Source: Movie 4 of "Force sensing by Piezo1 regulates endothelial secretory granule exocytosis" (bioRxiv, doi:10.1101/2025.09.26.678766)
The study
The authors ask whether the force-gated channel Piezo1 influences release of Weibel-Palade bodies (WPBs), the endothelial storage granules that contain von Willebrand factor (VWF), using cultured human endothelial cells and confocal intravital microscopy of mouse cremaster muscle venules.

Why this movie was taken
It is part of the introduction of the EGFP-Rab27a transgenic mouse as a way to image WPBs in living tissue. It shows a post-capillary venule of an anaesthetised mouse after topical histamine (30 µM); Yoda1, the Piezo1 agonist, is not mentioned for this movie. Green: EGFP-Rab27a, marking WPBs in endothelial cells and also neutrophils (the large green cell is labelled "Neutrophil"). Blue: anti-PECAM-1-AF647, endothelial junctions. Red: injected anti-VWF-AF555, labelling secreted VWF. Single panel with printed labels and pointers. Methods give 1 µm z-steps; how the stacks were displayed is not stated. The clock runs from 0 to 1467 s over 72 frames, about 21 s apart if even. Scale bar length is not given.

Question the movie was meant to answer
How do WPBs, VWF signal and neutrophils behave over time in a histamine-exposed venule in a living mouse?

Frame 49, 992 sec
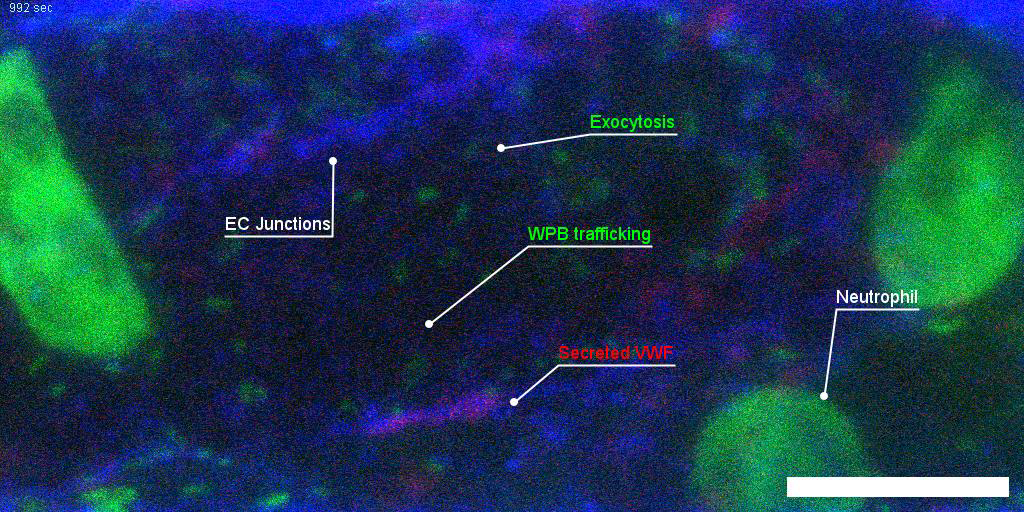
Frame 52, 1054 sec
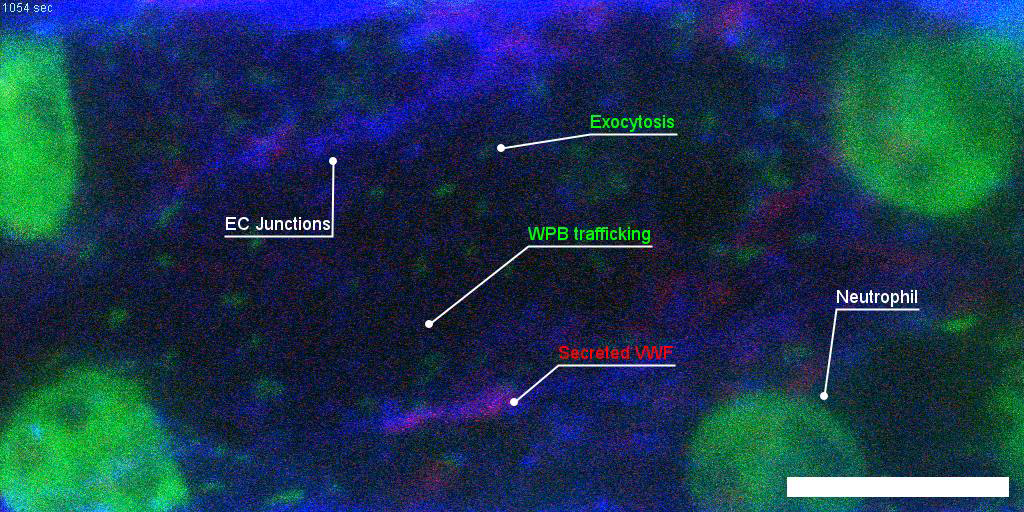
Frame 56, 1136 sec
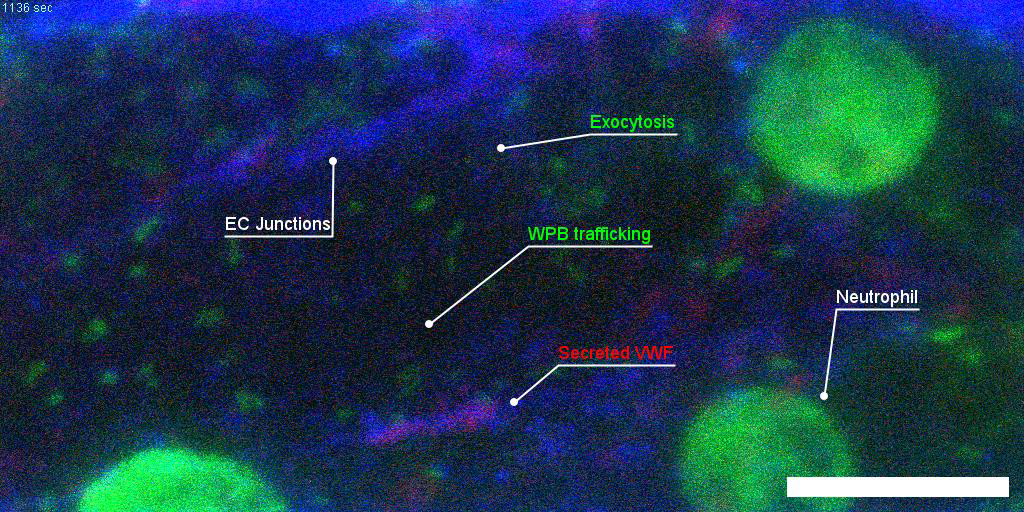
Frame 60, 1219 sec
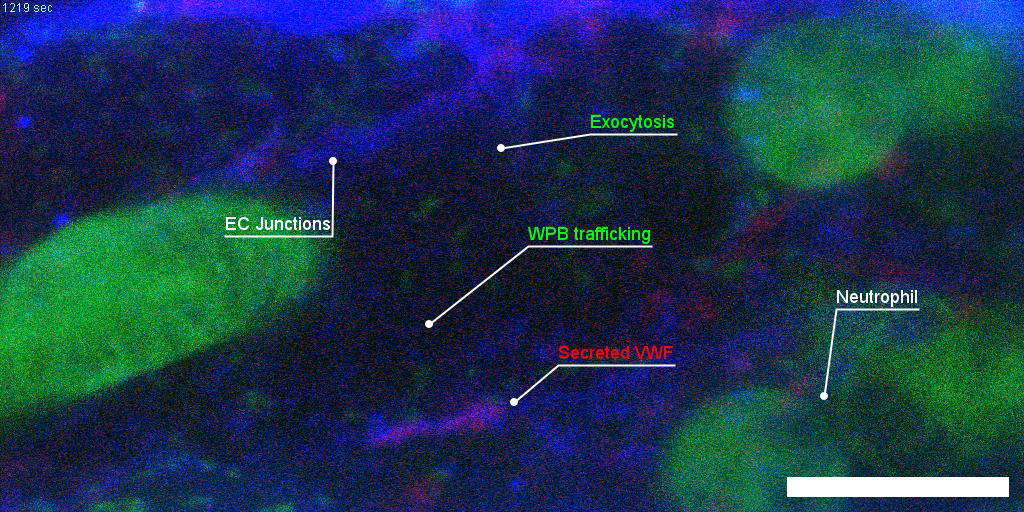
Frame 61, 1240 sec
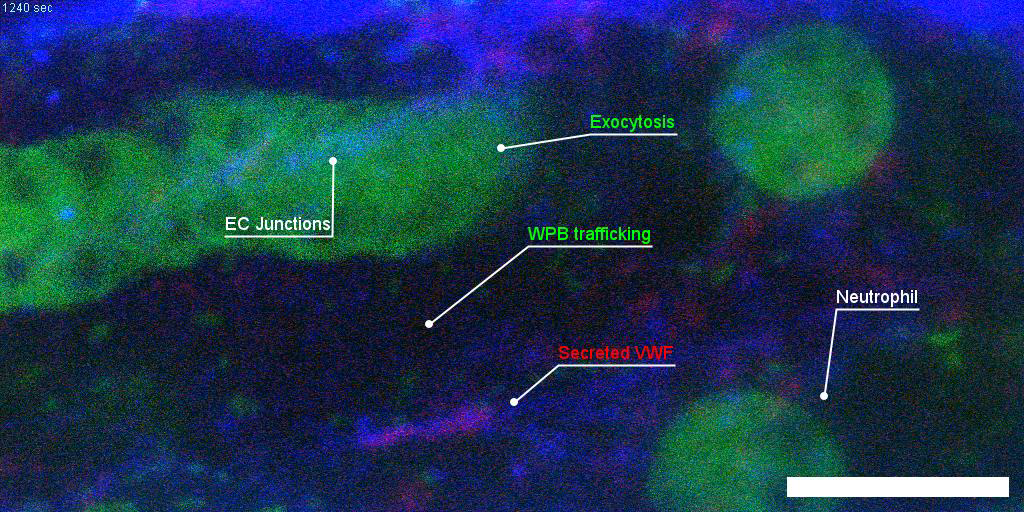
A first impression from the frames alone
The labelled WPB becomes a dim round spot that lingers for tens of seconds before vanishing. The notes record a clear rod at 1054 s, a smaller, rounder, fainter spot at 1095 s, almost nothing at 1136 s and none at 1157 s. In cultured endothelium the rod-to-sphere collapse takes a fraction of a second, and EGFP-Rab27a can mark the fused remnant. The lingering spot could therefore be a post-fusion remnant that keeps its Rab27a coat for at least one frame interval, giving a lower bound for clearance in a living vessel. A slow, incomplete fusion, or sinking out of depth with a change of orientation, would look similar.

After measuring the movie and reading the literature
Labelled granule vanishes; lingering remnant rests on one frame
One storage granule in a living mouse venule, which the authors label as being released, really does fade away, but the dim rounded "remnant" is clear in only one image between two blocked ones, so nothing can be said about how long it lasted.

Endothelial cells store von Willebrand factor in rod-shaped Weibel-Palade bodies. When one fuses with the cell surface in culture it rounds up in 30-200 ms, and round fused granules can then persist for minutes; EGFP-Rab27A has been imaged on such granules (PMC4169479). The first reader suggested that Movie 4 shows this in a living venule, with a minimum lifetime of one frame interval. The decisive tests, the single z-slices and a pH-sensitive cargo, cannot be run on these files.

The granule at the "Exocytosis" pointer does disappear. Its green signal was 12.5 and 12.7 in frames 51-52, 8.3 in frame 54, 4.7 in 56 and at background from 57, while a bright neighbour did not fade. Of 15 granules measured around it, 14 kept their signal and only this one fell. The authors' legend already says the movie shows exocytosis.

The rounded intermediate is much weaker. It is clear in one frame, 54, because neutrophils cover or blur the site in 53 and 55. Its axis ratio there is 1.44, against about 2.1-2.2 just before. A simulated dim rod looks that round in 3.9% of trials, so a real change is plausible. However, the same granule was already as dim in 3 of 39 earlier frames and as round in 2, and recovered.

The proposed lower bound does not follow. A remnant caught in one image could have formed just before it and gone just after. If this is fusion, the data give only an upper limit of about 100 s.

Fusion itself is not proved. No repeatable VWF rise is seen at the site. The cell is deforming: one neighbour shifts by about 14 px relative to another between frames 52 and 64. A faint spot about 13 px to the side is detectable in frames 57 and 62 and clear in 65-72. It may be another granule, or the same one displaced and partly out of depth, which is close to the first reader's own refuting condition. The unknown projection and 1 µm steps leave this open.

Movie 3, the only other time-lapse of this mouse line, gave no convincing loss among 111 spots; Movie 5 is a rendering. Figures 3, 4 and 5 show no single fusion event; the supplement's images could not be opened.

What survives is one disappearance that the authors already labelled. A lingering Rab27a remnant is possible but untested.

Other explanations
1) Local movement sideways or in depth with a change of tilt, about 40%. For: neutrophils cross in frames 50, 53 and 55; neighbour B shifts relative to A from (39,16) px in frame 52 to (35,23) in 56 and (33,29) in 64, so the cell deforms; a faint spot 13 px to the side is detected from frame 57, the frame where T reaches background, and clear in 65-72. This is close to the first reader's refuting condition. Against: 14 of 15 WPBs persist, the side spot is dimmer than T and intermittent in 58-64, and it may be another WPB.
2) Noise-driven rounding of a dim intact rod in frame 54. For: equal dimness in 3 of 39 and equal roundness in 2 of 39 earlier frames. Against: 3.9% in simulation, and it directly precedes the loss.
3) Bleaching, gain or whole-plane focus: rejected.
4) Pointer overlay: masked, and not touching T in frame 54.

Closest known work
Nearest: PMC4169479 (opened at passages). In cultured HUVEC the rod collapses to a spheroid 30-200 ms after fusion; rounded post-fusion WPBs persist inside the cell for several minutes, and EGFP-Rab27A was imaged on them. Same: a round Rab27A-marked remnant. Differs: culture, fusion proven by fluid-phase dye, swollen rather than small. Left as new: only the living-vessel setting, and that is not demonstrated here. PMC5558267 (opened at passages): rod-to-round collapse, and fused WPBs that stay rod-shaped at pH 5.5, in culture. PMC6166140: histamine fusion followed by luminal P-selectin loss. PMC4760305 and PMC5512060: no in vivo remnant lifetime in the passages read. Searches found no in vivo single-WPB fusion paper.

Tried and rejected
Bleaching, gain and whole-plane focus as the cause. VWF at the site as independent proof of fusion. PECAM drift was not used for alignment; positions were taken relative to WPB A. An automatic tracker for neighbour B jumped onto A before frame 46, so those values were discarded. Some free Gaussian fits after frame 56 ran to their limits and are not used as sizes. The blank-position null for the side spot was contaminated by WPBs and is not used. A search for fading WPBs in Movie 3 gave none. My first draft called frames 57-64 nearly empty; the side spot in 57 and 62 contradicts that and is now counted against fusion.

